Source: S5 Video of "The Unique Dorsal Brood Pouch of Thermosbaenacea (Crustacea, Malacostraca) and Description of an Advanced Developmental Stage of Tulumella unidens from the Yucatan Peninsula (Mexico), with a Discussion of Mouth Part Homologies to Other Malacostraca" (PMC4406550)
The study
The authors describe brooding and external development in Tulumella unidens, a small cave crustacean whose females carry their young dorsally under the carapace. One egg-carrying female was collected in an anchialine cave (Cenote Temple of Doom), kept alive for some hours, filmed in a Petri dish, then fixed for electron microscopy.

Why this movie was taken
It records one live advanced developmental stage newly released from the mother's brood pouch. It is wild-collected, with no experimental treatment, stain or fluorescent marker; brightness is simply light from the specimen and particles under LED illumination through a dissecting microscope. Single view, no labels, clock or scale bar. Movies were recorded at 60 frames per second; the playback timing of this file is not stated. Preserved young measure about 700-800 µm from eye lobe to uropod tip. The paper divides the body into a cephalic portion, a thorax and a pleon; the frames do not label them.

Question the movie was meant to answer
What, if anything, do the body and limbs of the young animal do outside the brood pouch, and does it change its place?

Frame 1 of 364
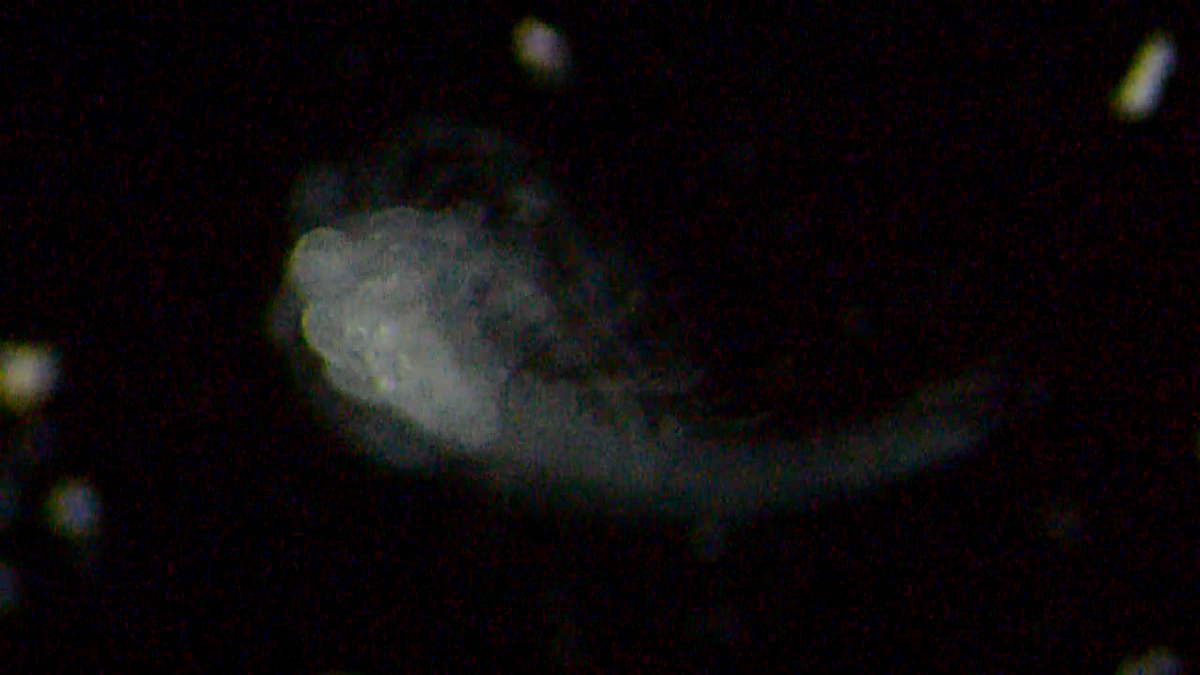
The animal is an advanced young of *Tulumella*, a cave crustacean whose embryos develop in the mother's dorsal brood pouch beneath her carapace. There she shelters them in moving water, and yolk laid down in the egg normally feeds growth while limbs, muscles and nerves mature. Outside the pouch this young has only its own neuromuscular system, so the movie asks whether it can already move its body and limbs, and whether that carries it anywhere.

Development is well along: the embryo has a broad anterior region tapering through the trunk into a long, slender pleon, with faint projections at its tip that are probably uropods. Two rounded lobes at the front are probably the eye lobes of the cephalic portion; no dark eye pigment is evident, as expected in a cave lineage. The dense, granular tissue behind them scatters the most light and may hold remaining yolk, though without a stain this is a guess. Fine limb-like processes fringe the concave side, which I therefore read as ventral, making the body gently flexed. The faint rim along the opposite side of the anterior body could be the young's own carapace. One frame cannot separate a held posture from a moment within a movement.

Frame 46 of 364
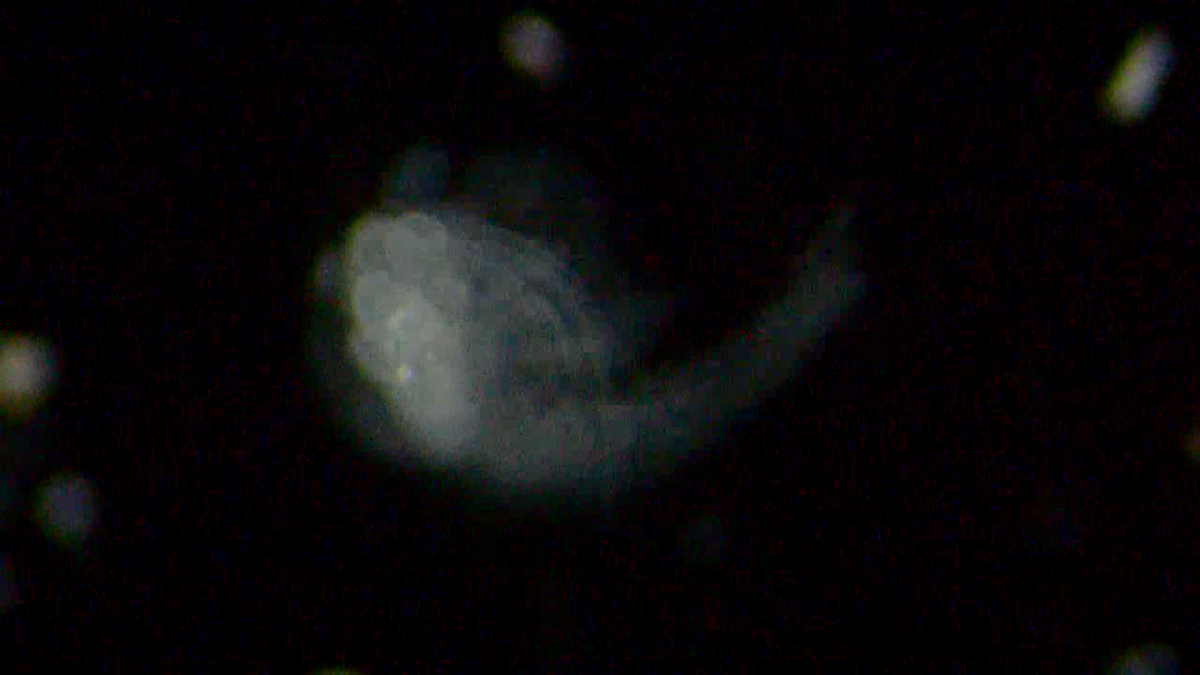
The young animal flexes its own trunk: after holding its gentle curve for most of the interval, it bends sharply over the last third. The pleon swings toward the limb-bearing side while the eye lobes and cephalic portion tip the opposite way, so the two ends approach each other. The bend is concentrated within the trunk, which a passing current would hardly produce; neighbouring particles barely shift, but they may lie at another depth and so cannot exclude a current by themselves. Probably the ventral longitudinal muscles of the thorax and pleon contract together, driven by the ventral nerve cord, which would mean these circuits already work at this stage. Some of the apparent shortening may come from the body rolling out of the focal plane.

The bending direction supports the ventral reading of the concave side. Before the flexion, the limbs there change from a ragged fringe to smoother, parallel arcs, perhaps folding against the body, though focus also shifts. So far the animal mainly changes shape; drawing its ends together is not yet evidence of travel.

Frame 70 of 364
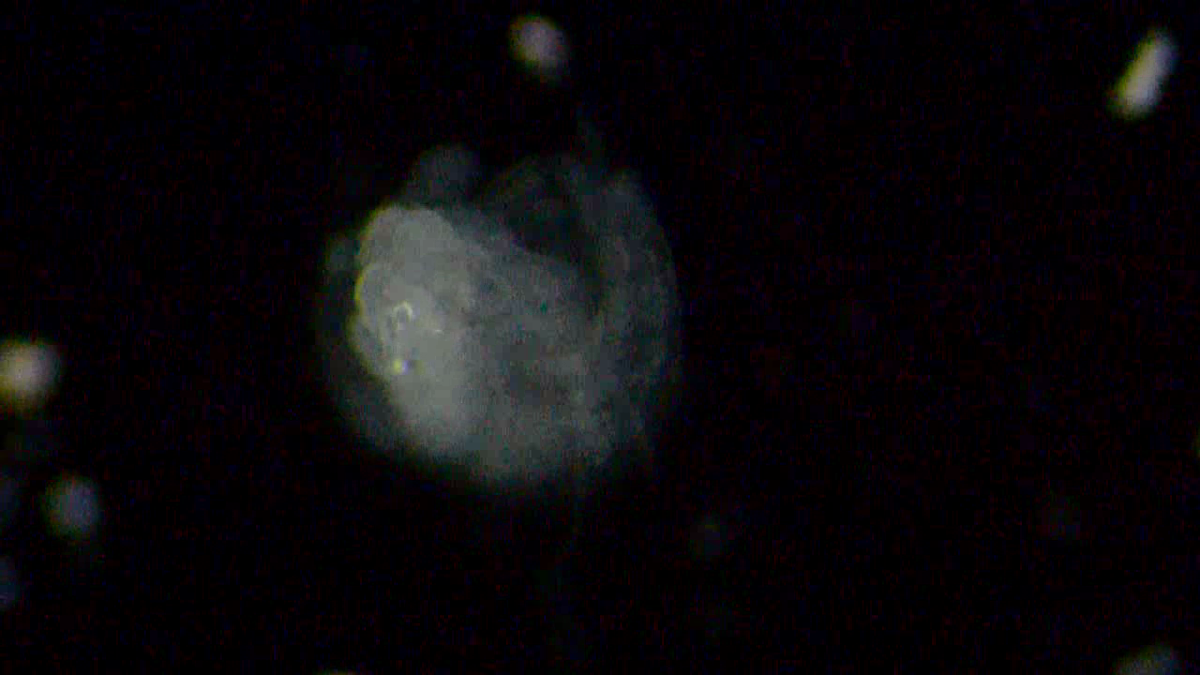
The young animal completes the flexion, folding its pleon forward beneath its thorax until the body is almost a closed curl. The pleon does nearly all the work: it swings quickly through the first half of the interval, hinging near the thorax-pleon boundary, then slows as it rounds up along the limbs with its forked tip, probably the uropods, pointing toward the head. Its visible length barely shortens, which favours true bending over the body rolling out of focus.

Probably the ventral flexor muscles of the pleon are still shortening, and the late slowing could reflect tissue resistance, contact with the limbs or waning muscle drive. The head and anterior trunk stay nearly still relative to nearby particles, so this stroke yields no clear travel. In adult shrimp-like crustaceans, rapid pleon flexion can drive backward escape; here the flexor machinery works, but without comparable thrust. No separate limb beat can be resolved.

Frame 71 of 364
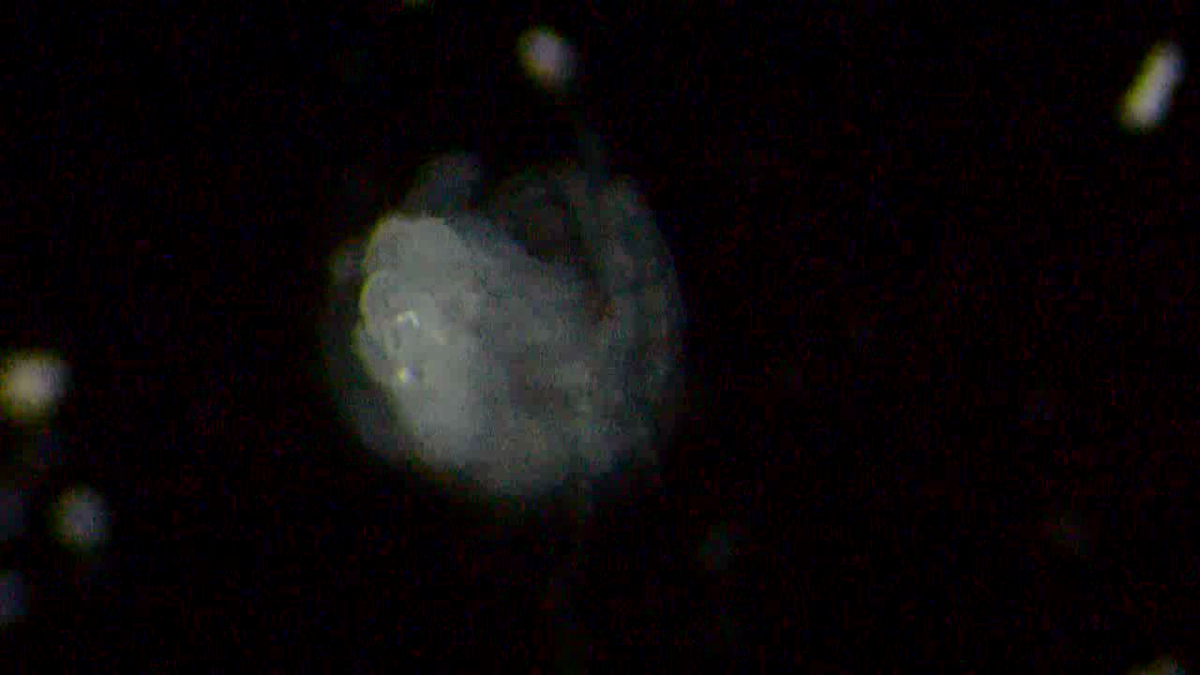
The young animal stays tightly curled, with its pleon still folded beneath the thorax and no clear re-extension. The animal and the particles around it shift together in nearly the same direction and by similar amounts, so this is movement of the dish or camera, not swimming. Any remaining difference between them is too small to count as travel.

The pleon has therefore neither rebounded nor closed further in this single-frame step. That fits a brief pause at the end of the flexion, probably with the flexor muscles still holding tension or with the extensors not yet recruited. One frame is too short to tell an active hold from slow passive recoil, and no separate limb stroke can be made out.

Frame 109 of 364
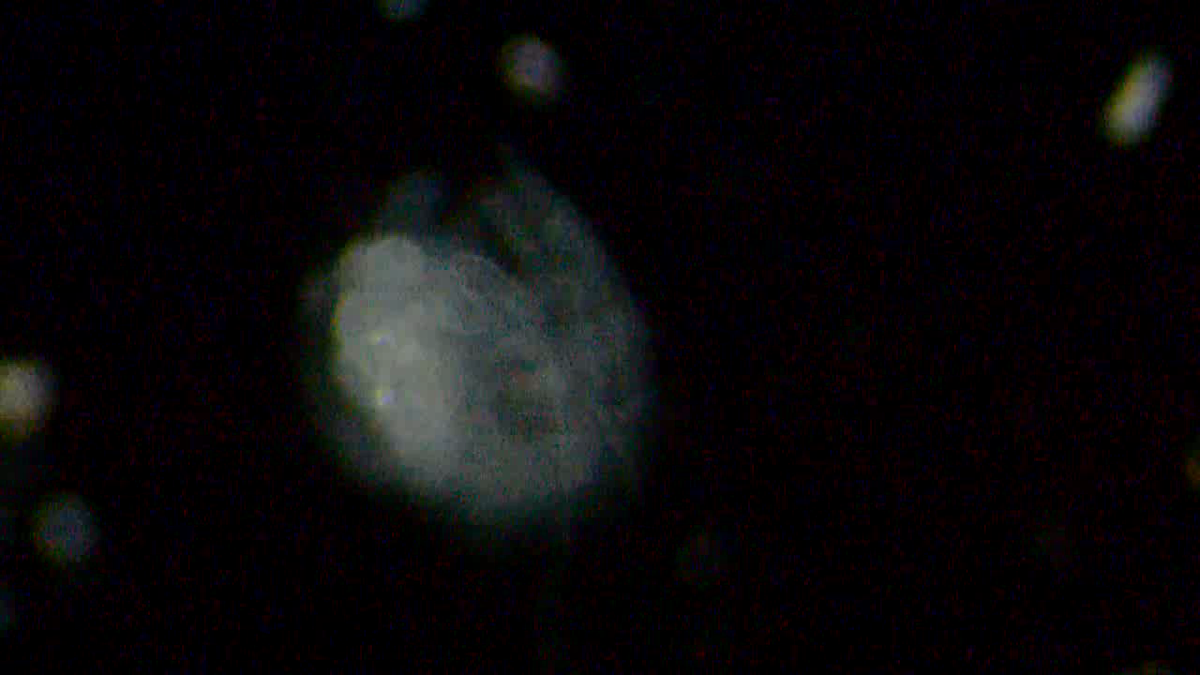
The young animal holds its curl through nearly the whole interval: the pleon stays folded beneath the thorax and the head and anterior trunk keep their shape. A longer hold without rebound makes a maintained posture more likely than the brief pause I suggested earlier. Probably the flexor muscles keep some tension, although a soft body that simply stays where it was bent would look similar.

Small adjustments occur within the curl. The overlapping bands along the pleon and limbs merge early. Later the rounded outline near the pleon's free end becomes more tapered, with a clearer cleft between it and the limb-bearing side. This may be slight straightening of the pleon tip or spreading of the uropods or limbs, but a small roll of the body could also produce it, and focus softens at the end. It is not yet re-extension.

The animal shifts largely with the surrounding particles, so the curl still gives no clear travel, and no rhythmic limb beat is resolved.

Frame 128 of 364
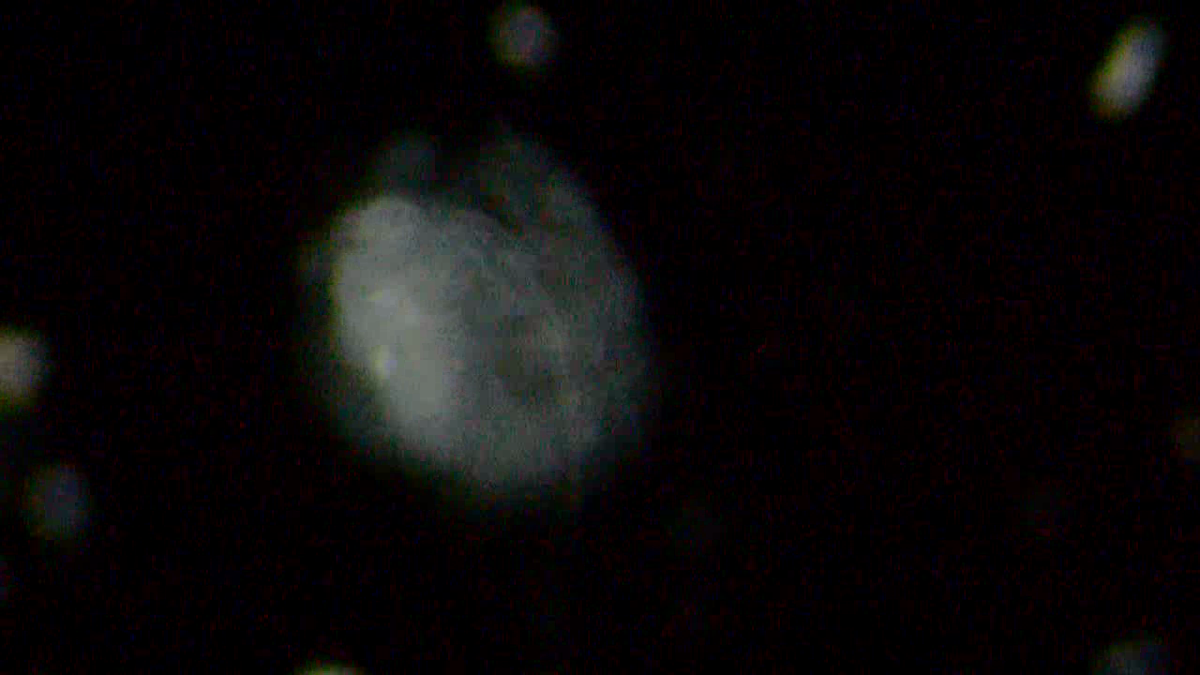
The young animal stays curled, with no re-extension and no further closing: its pleon remains folded beneath the thorax, and the head and anterior trunk keep their outline. The cleft between the tapered pleon end and the limb-bearing side also persists, so the small adjustment noted earlier has settled into the posture and does not develop into an opening stroke. Its edges only soften as focus drifts, which cannot be read as limb movement.

This longer stillness strengthens the case for a stable resting posture between bouts of activity. Probably the flexor and extensor muscles are near balance, with either low flexor tone or the soft cuticle and tissues keeping the bend; the frames cannot separate these. A folded body would also suit the confined space of the brood pouch, though that link is a guess. The animal and the surrounding particles shift together by nearly the same amount, so it still has not travelled under its own power.

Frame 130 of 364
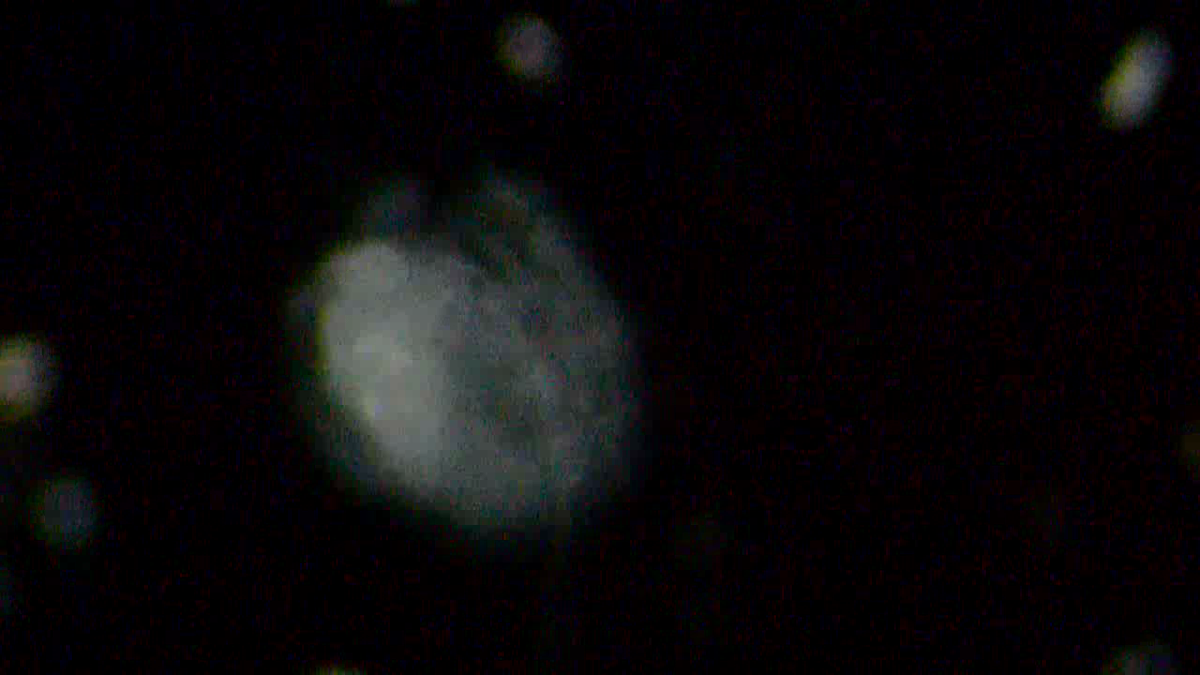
The young animal is carried out of place as an intact curl straight after a jolt to the dish. In the first step it and the surrounding particles lurch the same way together, with the animal going slightly further. In the second step the particles have stopped and begun to swing back, while the animal continues by about 7% of its width, away from the opening between the pleon's free end and the head and limbs.

This order makes a passive cause likely: probably the jolt sets the water moving, and a small body hanging in it overshoots debris that lies elsewhere, perhaps on the dish floor. The pleon stays folded and no stroke drives the shift, so it should not be counted as self-propelled travel. The cleft beside the pleon's free end shows darker gaps between strands, so the pleon tip or limbs may have loosened a little, actively or by drag. A small muscle contraction coinciding with the jolt cannot be excluded, and soft focus hides any individual limb stroke.

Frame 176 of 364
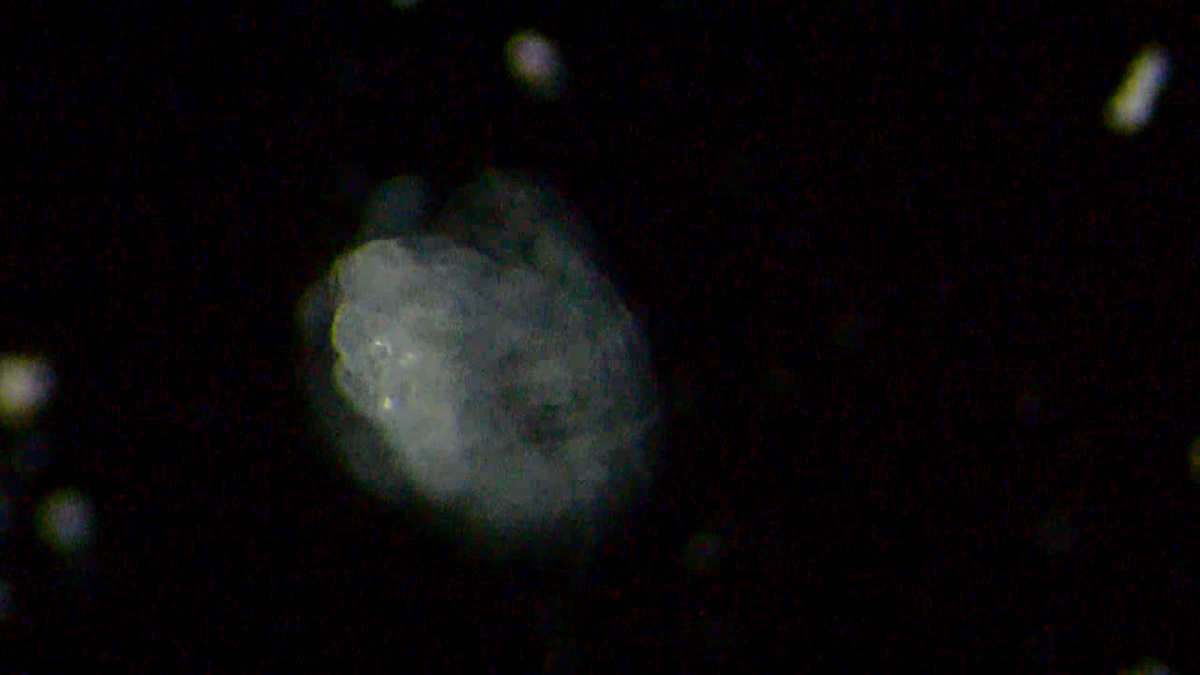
The young animal stays curled after its brief displacement. It swings back about two-fifths of the way within a couple of frames and then rests roughly 5% of its width from its old place, drifting with the particles. The pleon does not swing open and no swimming follows, so this looks like a small body settling in disturbed water, with drag quickly ending its motion, and not like the start of a new bout of activity.

The focus sharpens again, so the regained detail is not newly formed tissue. The dense mass shows the same scalloped margin of rounded lobes and few highly refractile, droplet-like bodies that appeared when the animal first curled, beneath a fainter outer layer. This strengthens the yolk reading: probably yolk-filled midgut with lipid droplets under body wall or carapace, still fuelling the young, although overlapping limb bases could also look lobed. The gaps near the opening smooth over midway, which may reflect a slight roll or limb resettling; focus prevents a choice, and no limb beat is resolved.

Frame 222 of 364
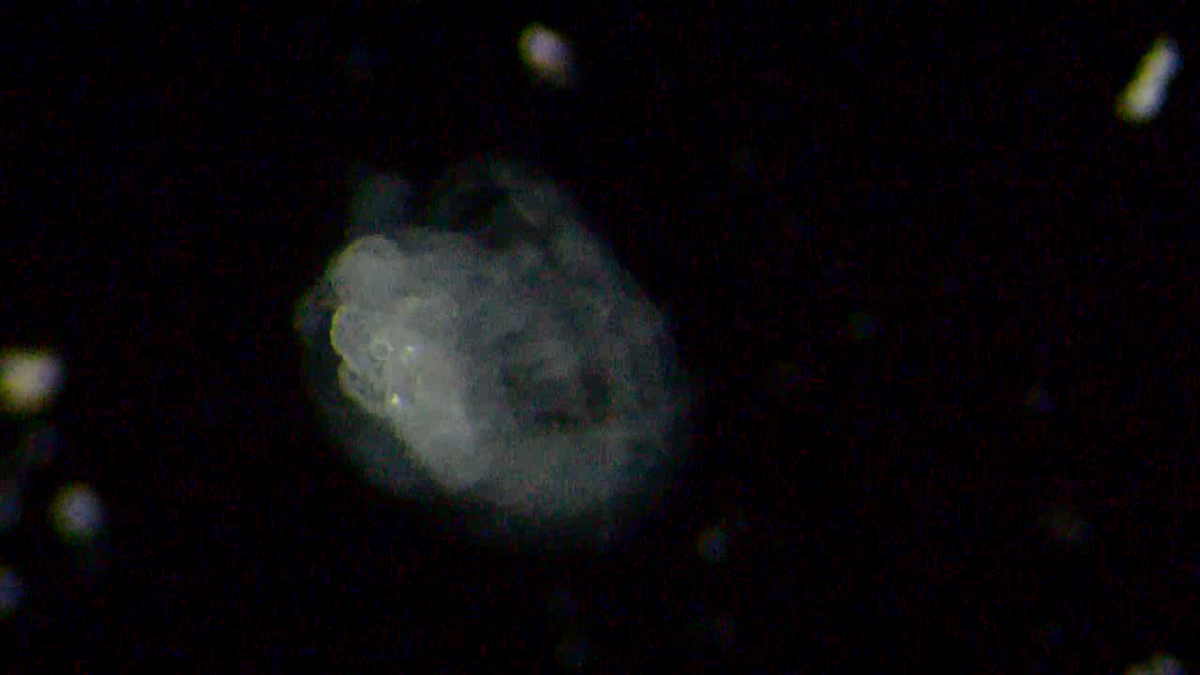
The young animal stays curled for most of the interval, then begins to loosen the curl slightly in the last stretch. The folded side opposite the dense mass bulges outward, the cavity within the curl widens, and the gap near the pleon's free end and the limbs darkens again. The body broadens by several percent, while the lobed mass moves slightly the other way relative to the particles, so shared drift cannot explain it. Probably the flexor muscles relax or the extensors start to pull, or the limbs push the folded pleon away from the thorax. A slight roll or sharper focus on faint margins could exaggerate the change. It is not yet re-extension, and the body as a whole does not clearly travel.

Midway, defocus hides the fine structure, but the scalloped lobes and refractile droplets return in the same arrangement. They are therefore stable internal bodies, which fits stored yolk and lipid. No limb beat is resolved.

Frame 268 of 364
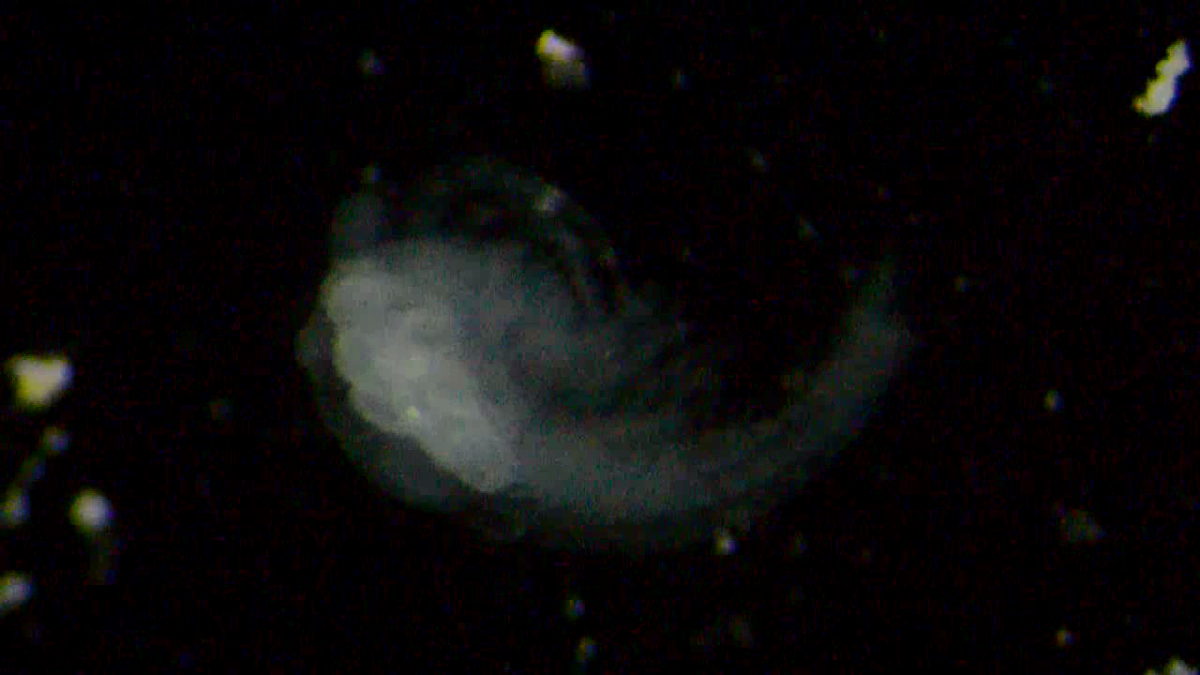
The young animal re-extends: its pleon peels away from the thorax and swings open until the curl becomes a broad, shallow arc. The loosening at frame 222 was therefore the start of this stroke. A gap appears first between pleon and limbs, then the forked tip sweeps outward quickly, slowing somewhat toward the end. The head tips slightly the opposite way relative to the particles, roughly reversing its tilt during flexion.

Probably the dorsal extensor muscles contract as the flexors relax, so both directions of movement already work; elastic recoil could contribute, but the long hold beforehand makes recoil alone less likely. The return looks more gradual than the flexion.

With the pleon withdrawn, slender oblique strands stand along the ventral thorax and spread into the freed space, probably thoracic limbs no longer pressed against the body. Their spreading could be passive, and no beat is resolved. The dense anterior mass stays nearly in place, so this large stroke still produces little travel.

